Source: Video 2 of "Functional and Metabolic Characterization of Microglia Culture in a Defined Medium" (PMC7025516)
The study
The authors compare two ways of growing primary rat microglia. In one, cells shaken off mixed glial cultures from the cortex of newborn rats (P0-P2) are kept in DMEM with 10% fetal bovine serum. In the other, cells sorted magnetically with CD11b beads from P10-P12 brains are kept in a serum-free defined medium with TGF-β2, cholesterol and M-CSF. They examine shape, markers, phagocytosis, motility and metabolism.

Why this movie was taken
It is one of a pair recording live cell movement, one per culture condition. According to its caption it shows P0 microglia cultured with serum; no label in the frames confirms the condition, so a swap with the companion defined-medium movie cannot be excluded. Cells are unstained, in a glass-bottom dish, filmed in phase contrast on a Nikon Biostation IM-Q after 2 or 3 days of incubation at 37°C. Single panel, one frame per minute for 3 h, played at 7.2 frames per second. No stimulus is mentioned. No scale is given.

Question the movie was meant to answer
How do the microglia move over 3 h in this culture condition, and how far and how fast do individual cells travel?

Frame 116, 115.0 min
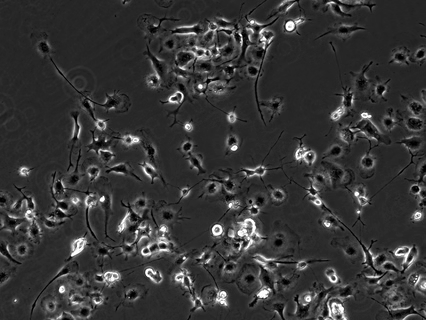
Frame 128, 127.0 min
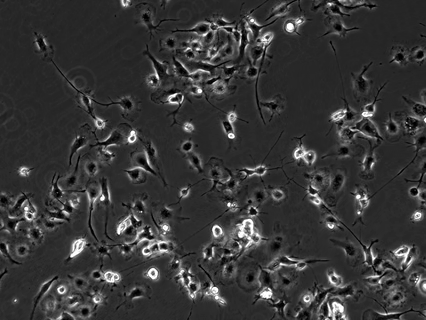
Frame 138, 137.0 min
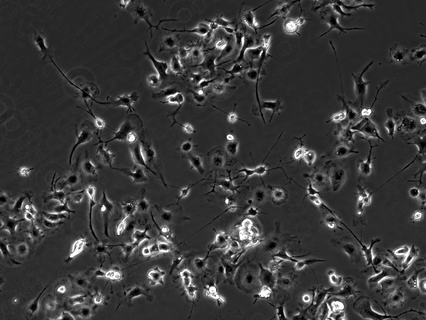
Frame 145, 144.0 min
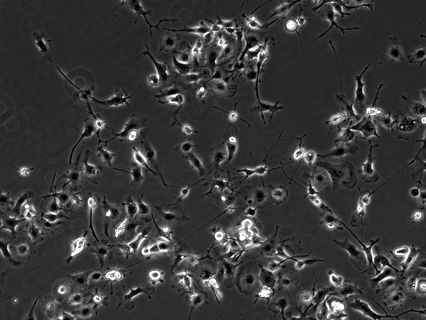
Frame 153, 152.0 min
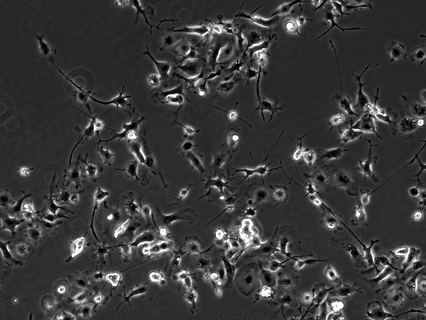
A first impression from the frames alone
The tethered head swings out and back repeatedly, with roughly 25-30 min between swings. The notes describe an advance to 48 min, a slow retreat to about 144 min and a failed fan at 147-152 min. The contact sheets suggest more order. The head is far back near 113-118 min, out again near 133, back near 144, out near 159-164 and back by 174-180. Its process stays attached throughout. This looks like a cell-scale oscillator: actin-driven extension stretches the tether, then contraction or elastic recoil returns the head. Two cycles cannot establish a period, and the positions were read by eye.

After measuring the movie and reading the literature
Tethered microglial cell swings out and back twice
One microglial cell at the end of a long attached process spread and moved outward, then rounded up and slid back, twice about 29 minutes apart, but one cell and two cycles do not show an oscillator and what makes it turn back is unknown.

What cannot be settled comes first: this is one cell and two swings, no drug was used, and the film stops before a third swing. No period and no molecular mechanism can be claimed.

The swings themselves are real. The cell sits at the end of a long process whose far end stays attached. Two position measures, body centroid and leading edge, place inward turns at 117 and 146 min and outward turns at about 133 and 163 min, each swing 9-12 px, about one body length. A raw kymograph shows the same two humps, drift is below 0.2 px and no frame is repeated. The body can be followed minute by minute. What the first reader called a failed fan at 147-152 min is the start of the second outward leg.

In both swings the shape follows the same order: the rounded body flattens into a dark fan as it sets out, and rounds to a bright ring as it returns. Brightness anticorrelates with outward speed (r about -0.6, about one circular shift in 60 as extreme), but only weakly (-0.21) during the large early advance. Active spreading and rounding fit best. Actin and myosin are inference.

An oscillator is poorly supported. Outward peaks are 85 then 29 min apart. Speed-matched random walks give two such regular cycles in under 1% of tracks, but this cell was picked afterwards from about 130 long tracks, so up to about one by chance is expected.

Neighbour contact looked like a cause, because the head was near other cells at 3 of 3 outward turns. A direct test does not support this: something lies within 3 px of the head in at least 96% of frames, when advancing as well as when retreating, and a neighbour's tip touched the head while it was still moving outward. Contact stays possible, at about 20%.

Recoil of the whole tether is unlikely by eye, since a bead behind the body stays nearly still, but automatic bead tracking failed, and recoil of the nearest segment is open.

No tethered swing was confirmed in the one companion movie; five of eight screen hits inspected were swaps or wobbling cells.

The paper reports only speed and distance; Figure 5 has no time axis and Figure 1 shows fixed cells. Microglial bodies oscillating between channels and reversing are already in print (PMC3853476). What remains new is the per-minute timing of one tethered cell: modest, and ordinary in kind.

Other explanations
(1) Contact with neighbours triggers each return (20%). For: the head was touching or close to other cells at 3 of 3 outward turns (49, 134, 163 min), with touch clear only at 134 min. Against: an automated gap measure finds another structure within 3 px of the head in 96-99% of all frames, 100% of advancing frames and 93-98% of retreating ones, so nearness does not predict turning (it may count halo and debris as neighbours). A neighbour's process tip already touched the head at about 119-130 min while it was moving outward. (2) Intrinsic oscillator of about 29 min (12%). For: two near-equal cycles; speed-matched random walks give two such regular cycles in 0.1-0.9% of 181-min tracks. Against: cell chosen afterwards among about 130 long tracks, so about 0.1-1 chance case is expected; earlier interval 85 min; no third turn. The chance reading is part of the favoured explanation. (3) Elastic recoil of the tether (5%). Against: by eye a dark bead just behind the head stays at y about 202-208 px while the head moves 10-12 px, and the distal process barely shifts sideways. Caution: automatic tracking of the bead failed (it jumped along the process, sd 5.5 px), and the process did bow a few px at y = 212 during swing 2. Recoil of the segment next to the head is not excluded. (4) Cell swap, drift, frame artefact or pulling by a neighbour (3%): continuous frames, negligible drift, and visible gap to the neighbour's process in most of swing 2.

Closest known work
Nearest: PMC3853476 (passages opened), primary microglia in microfluidic channels, reporting cell bodies oscillating between two adjacent channels, processes moving in and out, and cells inverting direction. Same: primary microglia, repeated back-and-forth bodies. Differs: channels, a frame per 30 min, no fixed tether, no timing. Left as new: per-minute timing of two swings by one cell on a persistent tether on a flat dish. PMC3522601 (passages opened): Schwann cells, front collapse then soma reversal; drug-induced, not repeated. PMC5436877 (passages opened): model of melanoma cells with persistent, random or oscillatory lamellipodia; two competing ends. PMC9090490 (passages opened): T-cell shape oscillations of about 100 s during forward migration. PMC5161303 (abstract only): contact inhibition model in which colliding cells reverse, stick or pass.

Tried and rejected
My first favourite, that contact sets each outward limit, was dropped as the lead after the gap measure and the contact during outward movement. First tracker drifted onto the neighbour's droplet, replaced. First repeat screen gave zero hits but fragmented the target, so failed its positive control; second recovers the target yet admits identity swaps, main movie 11 hits in 530 windows, at least three around the target; not a prevalence. Automatic bead tracking failed. No periodogram: two cycles cannot give a period. Search on microglial contact repulsion was refused, allowance spent.

